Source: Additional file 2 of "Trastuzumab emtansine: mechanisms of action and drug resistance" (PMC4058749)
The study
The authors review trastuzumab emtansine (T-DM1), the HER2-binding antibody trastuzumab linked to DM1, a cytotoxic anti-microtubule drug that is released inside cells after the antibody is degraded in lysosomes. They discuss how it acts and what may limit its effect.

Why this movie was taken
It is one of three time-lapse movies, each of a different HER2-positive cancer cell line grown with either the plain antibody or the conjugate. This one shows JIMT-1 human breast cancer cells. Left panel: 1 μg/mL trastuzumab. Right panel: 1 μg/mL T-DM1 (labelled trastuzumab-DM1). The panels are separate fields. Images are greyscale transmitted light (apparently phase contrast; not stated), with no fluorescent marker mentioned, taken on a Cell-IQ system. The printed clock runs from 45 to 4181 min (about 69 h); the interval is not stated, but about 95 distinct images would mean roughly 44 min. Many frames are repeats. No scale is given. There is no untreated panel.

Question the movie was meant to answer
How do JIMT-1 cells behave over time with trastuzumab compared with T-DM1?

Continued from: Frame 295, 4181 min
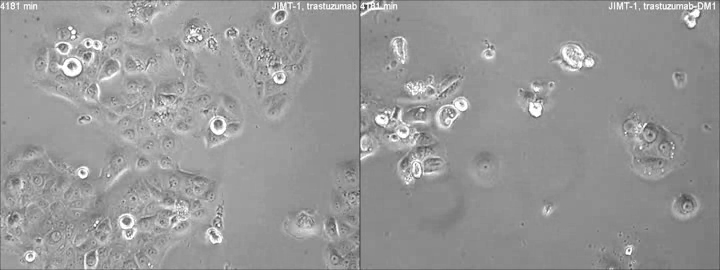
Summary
JIMT-1 cells are HER2-amplified epithelial cancer cells that divide by rounding, cleaving and re-adhering as flat sheet. Trastuzumab leaves this cycle working. A lower-island cell rounds, cleaves and flattens between 397 and 485 min, and daughters born near 837 and 1057 min re-enter mitosis about 25–26 h later, at 2333–2377 and 2597–2641 min. Small islands become broad, linked, nucleated sheets, roughly doubling covered area from 29% to 59% by 4005 min despite some deaths.

T-DM1 uses HER2 to enter; lysosomal digestion should then release DM1-containing catabolites that disable spindle microtubules. Both fields look similar at 45 min and T-DM1 cells still cleave early (221 min), but from about 529 min rounding becomes prolonged. Two cells stay round about 17 h before turning ragged (1629 min), one about 14 h before breaking up by 2817 min, and another about 25 h to the end. Others flatten without clear daughters, probably by slippage. One delayed division (1233–1409 min) re-adheres, and its vacuolated patch is still spread at 4181 min. Covered area stays near 24%.

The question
JIMT-1 cells proliferate with trastuzumab but fail to expand with T-DM1, where prolonged rounding, failed cleavage and probable deaths dominate. The paired panels at 45, 2377, 3301 and 4181 min show this divergence. Rounding to cleavage took about 90 min to three hours in trastuzumab cells, against many hours without cleavage in several T-DM1 cells. Long rounding is not exclusive to T-DM1: one trastuzumab cell stayed round about 10 h before probably dying (1365 min). Incomplete killing agrees with earlier work, in which 76% of JIMT-1 cells remained viable after 72 h of T-DM1, and xenografts showed aberrant mitoses and giant multinucleated cells [PMC3219209].

The movie answers the behavioural comparison clearly for these two fields, but the wider question only partly. There is one field per treatment, the T-DM1 field started sparser, and no untreated panel shows whether trastuzumab slows growth. Without DNA, tubulin or death markers, mitotic arrest and DM1 action remain inferred.

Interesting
Attached T-DM1 cells inflate and empty large vacuoles (from 1673 min, largest at 2641–3301 min), and vacuolated cells can stay attached for a day or more. These could be endolysosomes swollen during conjugate processing, or general stress, macropinocytosis or an engulfed cell. The vacuoles are clear; their identity is a guess. LAMP1 imaging with labelled T-DM1, a non-binding DM1 conjugate and free drug would test it.

Some T-DM1 cells round, then flatten without visible daughters (2289, 3301 and 3873 min). This could be mitotic slippage yielding tetraploid survivors, or reversible contraction. I am moderately sure of the respreading, less of slippage. Histone and cyclin B1 reporters with lineage tracking would separate them; labelled conjugate in the same cells would test whether uneven delivery decides fate.

With trastuzumab, a giant cell rounds by 3785 min and stays uncleaved about 6.6 h, while smaller neighbours divide. It may be a polyploid cell slow to satisfy the spindle checkpoint. The delay is clear, but mitosis is only probable, from one cell. DNA and spindle imaging, with untreated controls, would test this.

